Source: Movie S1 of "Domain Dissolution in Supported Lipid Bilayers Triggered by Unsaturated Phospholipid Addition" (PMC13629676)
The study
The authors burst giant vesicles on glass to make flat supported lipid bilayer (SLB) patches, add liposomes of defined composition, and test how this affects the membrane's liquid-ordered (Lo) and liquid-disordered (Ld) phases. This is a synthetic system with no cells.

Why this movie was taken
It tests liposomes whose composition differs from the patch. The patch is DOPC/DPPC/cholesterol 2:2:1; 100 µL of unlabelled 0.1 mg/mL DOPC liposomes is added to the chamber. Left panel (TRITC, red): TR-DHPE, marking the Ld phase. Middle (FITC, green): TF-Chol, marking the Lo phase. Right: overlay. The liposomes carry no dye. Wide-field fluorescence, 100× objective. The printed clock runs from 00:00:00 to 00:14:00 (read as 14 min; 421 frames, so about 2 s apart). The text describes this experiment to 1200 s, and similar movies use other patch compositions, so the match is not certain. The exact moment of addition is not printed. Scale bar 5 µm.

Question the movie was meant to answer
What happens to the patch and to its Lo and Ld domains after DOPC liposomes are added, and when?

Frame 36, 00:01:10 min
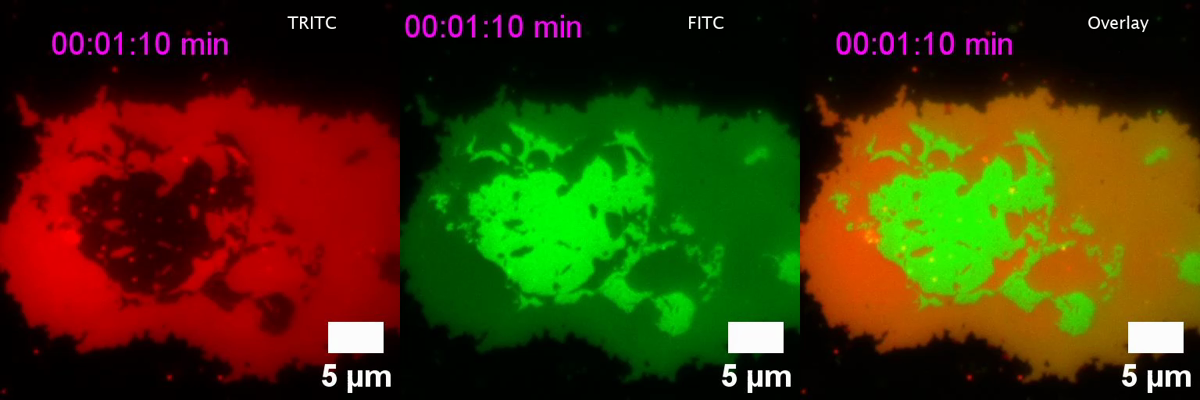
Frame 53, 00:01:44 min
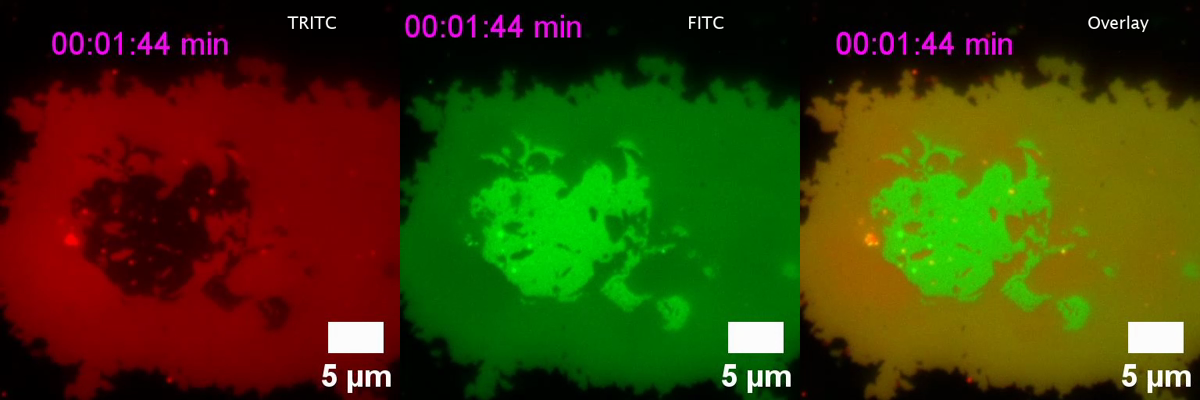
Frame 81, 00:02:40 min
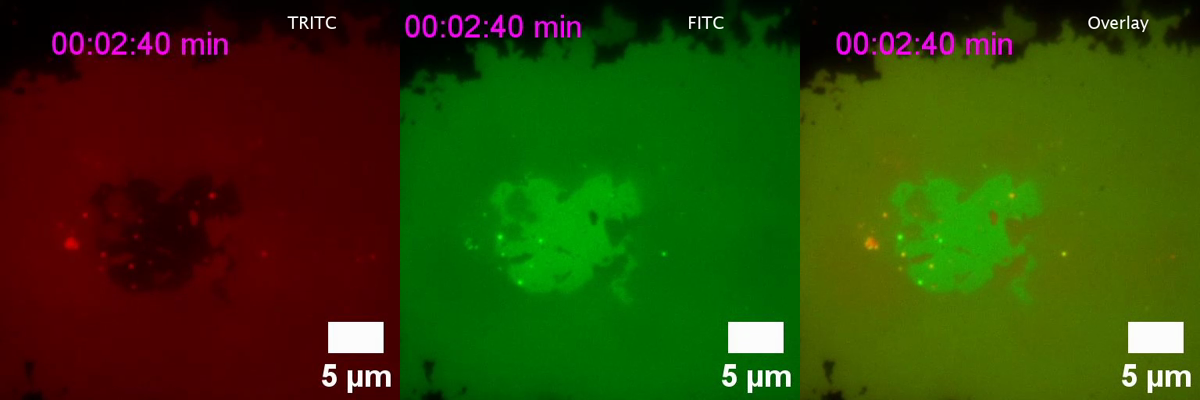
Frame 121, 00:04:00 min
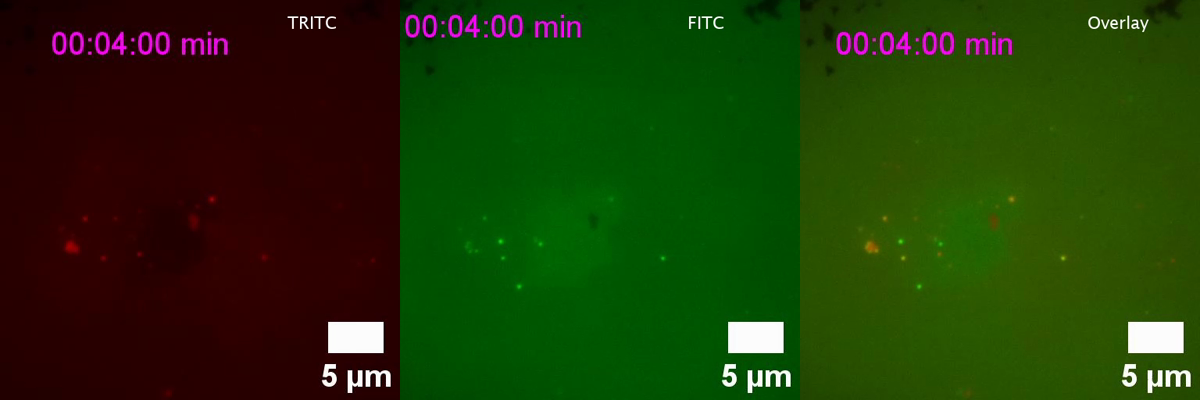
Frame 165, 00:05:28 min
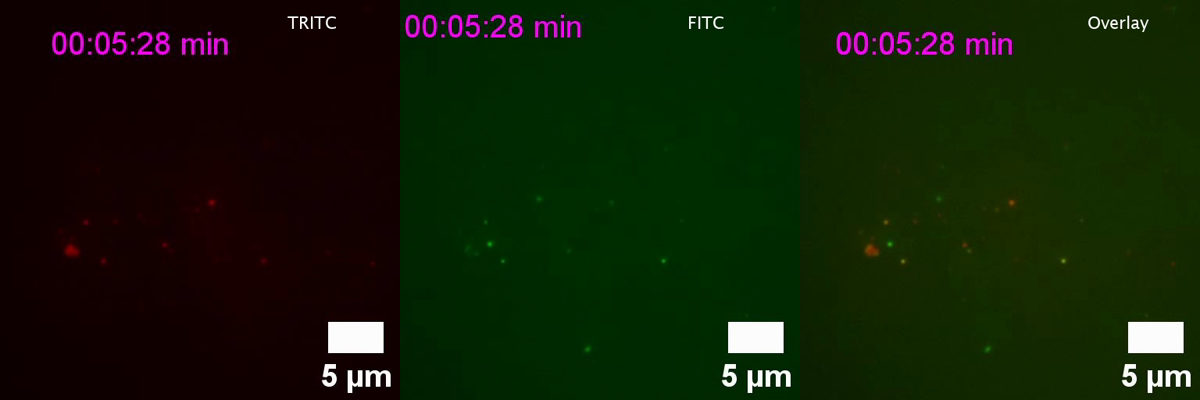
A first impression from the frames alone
TF-Chol-rich puncta stay locked in place, then all start moving within the window in which the last Lo contrast vanishes. Seen: from about 2:40 to 4:24 three TF-Chol-rich puncta keep their positions relative to the fixed cluster. By 4:48 the lower one has jumped several micrometres and keeps wandering, the one nearest the cluster has begun to shift, and the third has moved or been lost by 5:12-5:28. Mixed-dye and TR-DHPE-rich puncta nearby stay put over the same interval. By 3:36-4:00 the visible Lo margin had already retreated from the two left puncta, so they were not simply sitting on resolvable Lo. Inference: these Lo-like particles were held by residual sub-resolution Lo (or a gel-like or cholesterol-rich contact) and let go when the whole sheet crossed into one phase. Their release may be a local reporter of a transition that fluorescence contrast shows only late. A change in membrane tension or adhesion as the last gaps close (about 4:30) could also unlock them.

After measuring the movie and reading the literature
Stuck membrane specks start moving as domains dissolve
On a flat artificial membrane, five of about twelve tracked bright specks began to wander one after another as the last ordered patch faded, a similar change was seen in one of two other movies with fast-dissolving patches, and the cause is untested.

Around the dissolving ordered (Lo) core there are bright puncta, some rich in TF-Chol, some in TR-DHPE, some in both. Tracked against puncta that never move, the three named TF-Chol-rich ones are still to a few hundredths of a micrometre over frames 90-120, then leave abruptly at about 4:16, 4:26 and 4:48. In all, 5 of about 12 tracked puncta leave and 7 stay, so this is not drift.

The first reading needs narrowing. Two of the three had moved about a micrometre before settling at frame 80-86, in or at the edge of visible Lo. A TR-rich punctum wandered until about frame 107, stuck, and left at 140-142, and a small mixed one followed, so release is not limited to TF-Chol puncta. Release is spread over about 40 s, and one punctum stays confined.

The timing link has partial support. TR-DHPE contrast of the core ends at about frame 133-137, within the releases; TF-Chol contrast ends later, near 165, on an uneven background. In si_004 contrast reaches about 0.02 at frame 100, and 13 of about 21 distinct puncta leave at frames 104-148, 10 of them without earlier mobile spells. That list favours puncta that began still, and others there moved earlier. Late bright tracks show no mobile spells where domains last: 0 of 5 in si_005 and 0 of 37 in si_007. Against a general rule, si_003 loses Lo by about frame 60 while its brightest puncta stay pinned. So the pattern is in 2 of 3 fast-dissolving movies.

Cause is untested. Local TR contrast had gone 20-60 s before release, and no residual Lo was resolved, so a hidden clamp is inference. Elapsed time since addition remains a serious rival, since both positive movies release at similar clock times; si_007 speaks against it but carries GM1/CTxB. Random unpinning was not tested against a null. Gap closing is unlikely as the general trigger, since 16-31% of the scored field in si_004 was still uncovered.

The best account is that membrane-attached structures (identity inferred) become mobile as the sheet becomes a DOPC-rich fluid. The source paper, the nearest work I opened, reports lipid diffusion rising from 0.50 to 1.83 um2/s but does not mention puncta in its text, captions or supplement; Figure 6 itself could not be viewed. Greater mobility in a more fluid membrane is expected, so this is a new case of a known kind. Replicates at several dissolution rates would separate transition from elapsed time.

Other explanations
Time since liposome addition, i.e. gradual DOPC enrichment or change in adhesion, rather than the transition (30%). For: clock times overlap (4:14-4:56 here, 3:26-4:54 in si_004) and release lags local Lo loss. Against: si_007 shows no such release, but it carries GM1/CTxB, so it is an imperfect control.
Independent stochastic unpinning from substrate defects (20%). For: most puncta here never release; three stopped and restarted; si_003. Against: five releases within about 20 frames; 13 within 45 in si_004. No null test was run.
Tension change as last gaps close (3%). For: gaps here vanish at about 4:10-4:30. Against: in si_004, 16-31% of the scored field was uncovered during release.
Drift, compression or repeated frames (2%): fixed puncta in the same frames argue against it.
The reader's specific clamp by residual Lo or gel is a sub-case of the leading account: not excluded, no direct sign.

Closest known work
Nearest paper opened: PMC13629676 (the source). Same membranes; reports faster lipid diffusion after dissolution by FRAP. Left as new: the timed still-to-mobile change of individual puncta, in 2 movies.
Not opened, abstracts only: PMC8517973, liposomes tethered to a lipid membrane diffuse with size- and tether-dependent drag, no phase change; PMC11957375, lipid tracking in colloid-supported DOPC/DPPC/cholesterol bilayers, single lipids; PMC6023006, review of inclusion diffusion in bilayers.
Seven searches gave no title or abstract on timed release of puncta during Lo dissolution; the search covers titles and abstracts only.

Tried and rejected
Drift or stage jump (fixed puncta stay within about 0.1 um in the release window). Duplicate or frozen frames. TF-Chol-only release (a TR-rich punctum also leaves; both colours in si_004). Gap closing as general trigger (si_004 still has gaps). Simple pinning by visible Lo (puncta moved inside Lo, then stopped). Outer-first order of release here (five puncta, one pair out of order, found after the fact): not relied on. Mobile spells at about frame 212-221 in si_003 were set aside as probable drift error because few tracks define drift there; without that judgement, 6 of its 12 late bright tracks have a mobile spell, at scattered times. Detections before about frame 80 and in si_006 (100 of 563 late tracks with mobile spells) pick up domain texture and were not counted.

